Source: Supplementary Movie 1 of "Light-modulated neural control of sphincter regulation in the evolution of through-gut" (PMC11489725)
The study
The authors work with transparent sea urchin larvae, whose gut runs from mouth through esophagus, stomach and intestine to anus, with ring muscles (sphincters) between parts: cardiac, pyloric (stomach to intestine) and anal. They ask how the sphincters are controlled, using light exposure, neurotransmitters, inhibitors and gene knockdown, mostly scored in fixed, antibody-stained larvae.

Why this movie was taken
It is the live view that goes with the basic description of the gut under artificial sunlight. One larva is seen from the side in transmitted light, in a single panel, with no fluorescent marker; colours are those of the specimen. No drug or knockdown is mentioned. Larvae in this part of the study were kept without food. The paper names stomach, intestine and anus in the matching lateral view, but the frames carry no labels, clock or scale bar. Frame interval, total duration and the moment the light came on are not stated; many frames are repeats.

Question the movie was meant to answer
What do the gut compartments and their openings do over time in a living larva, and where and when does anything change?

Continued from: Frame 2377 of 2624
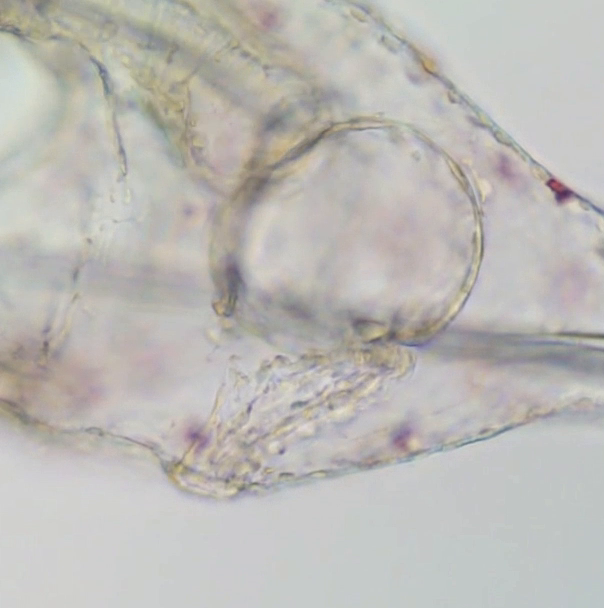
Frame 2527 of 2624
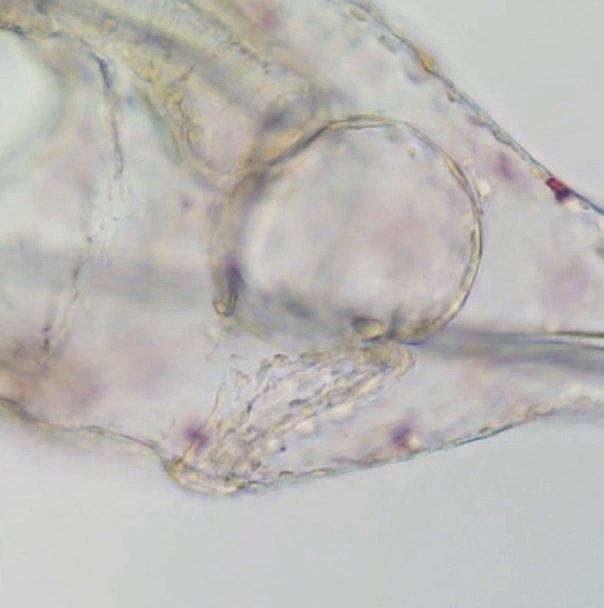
The esophagus regains most of its resting shape early in this interval and then settles very slowly. The oral-side wall of its lower part bows back toward the mouth into a smooth curve, the remaining folds flatten against it, and the lumen returns to a rounded pouch. The strand in the body cavity and the rest of the gut ease back the same way and then almost stop. Near-complete recovery after both squeezes fits muscle cells that shorten briefly and release, letting elastic tissue and fluid restore the resting shape; the long, slow tail is typical of soft tissue creeping back. No third contraction is evident, although a very brief one could be missed, so there is still no basis for claiming a regular rhythm.

The intestine remains a narrow, creased tube with no clear refilling, so its collapse outlasts both foregut cycles and probably has a different cause. The stomach stays taut. The fold at its floor keeps its shape, with no channel or passing material to show the pylorus opening, and the anus shows no clear opening either.

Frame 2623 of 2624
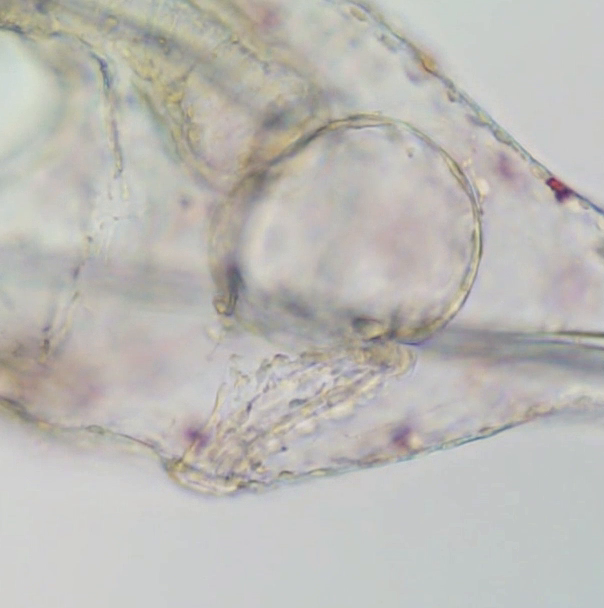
The gut is at rest, with almost no change in any compartment as the movie ends. The esophagus stays a rounded pouch without a third squeeze, so its two contractions remain a short bout rather than a demonstrated rhythm. The stomach keeps its taut, round outline, and a speck beside its upper wall barely moves, which suggests that it is attached there or lies in nearly still fluid.

The fold at the stomach floor keeps its shape and does not develop into a channel. The intestine remains narrow and creased without refilling. That fits a pylorus still closed between a full stomach and a collapsed intestine, although a passage outside this plane could be missed. Its lost fluid most likely left through the anus, but this movie never resolves that opening or outflow, and it cannot tie the collapse to light.

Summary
The larval gut acts as a series of compartments that can change volume separately. Stomach and intestine stayed distended until about frame 500; a few particles wandered locally in the stomach, perhaps stirred by cilia. The intestine began to narrow around frames 500–550, first along its stomach-facing wall. Its other wall pulled in from about frame 620 near the pylorus, 850 at mid-length and 1000 toward the anus. Width at mid-length fell to about 89% at frame 973, 75% at 1237, 67% at 1465 and 60% at 2125, fastest around 1000–1300 and slow after about 1650. The pyloric and anal ends stayed anchored, so the wall creased and seemed to thicken. The intestine did not refill by frame 2623. This course fits a stretched epithelium recoiling as fluid escapes, probably through the anus, or a slow contraction starting at the pyloric end. The stomach kept its diameter throughout, so its contents were evidently retained. The lower esophagus contracted twice, starting at about 2233 and 2338 and deepest near 2266–2271 and 2356. Each time its lining bunched and it carried the stomach, hindgut and, to a lesser degree, the whole body with it, then it recovered most of its rounded shape. Circumesophageal muscle probably drove this; no swallowed material was seen. Real durations are unknown because the frame interval is not given and frames repeat.

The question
The movie answers partly. It clearly shows where and when compartments change: the intestine is full until about frame 500, clearly shrinking by 973, crumpled at 1465 and nearly at its final width by about 1800, while the stomach keeps its size. The esophagus contracts briefly twice and is relaxed at 2623. The hindgut is displaced during these squeezes but does not visibly reshape. The openings are not resolved. The authors describe the movie as the intestine contracting when the anus opens, and the shrinkage agrees with that, but no anal gap or outflow can be made out in this plane. No channel is seen at the cardiac or pyloric junction either, although passages outside the focal plane could be missed. Without light onset or a dark control, light cannot be assigned as the cause.

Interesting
First, the intestine narrows from its pyloric end toward its anal end, then slows as its wall thickens. Confidence in the order is high, in its cause low: slow contraction would push fluid toward the anus, but passive recoil would look similar if the anal end lags because it is tied to the epidermis. Labelled membranes and injected fluorescent dextran could measure cell height, volume and exit route; a myosin inhibitor would test for active shortening, if its effects on sphincters are controlled for.

Second, the unfed esophagus contracted only after the intestine had largely collapsed. The contractions are clear, but a link to emptying is speculative, since two events could coincide by chance; larvae of this species normally swallow at least once a minute, scored by esophageal contraction (PMC5341096). Long recordings of many larvae with a known time base, with light on and off, would test the timing; calcium imaging with nerve blockade could separate neural from muscle-driven activity.

Third, the fold at the stomach floor changes from a thin wedge to a rounder lip mainly between frames 661 and 973, while the intestine draws away from it, and then keeps that form. The fold is probably reshaped as intestinal pressure falls, though a change in pyloric tone is possible. Confidence is low; focal shift is possible. Optical sections with labelled sphincter muscle and luminal dye would distinguish these.

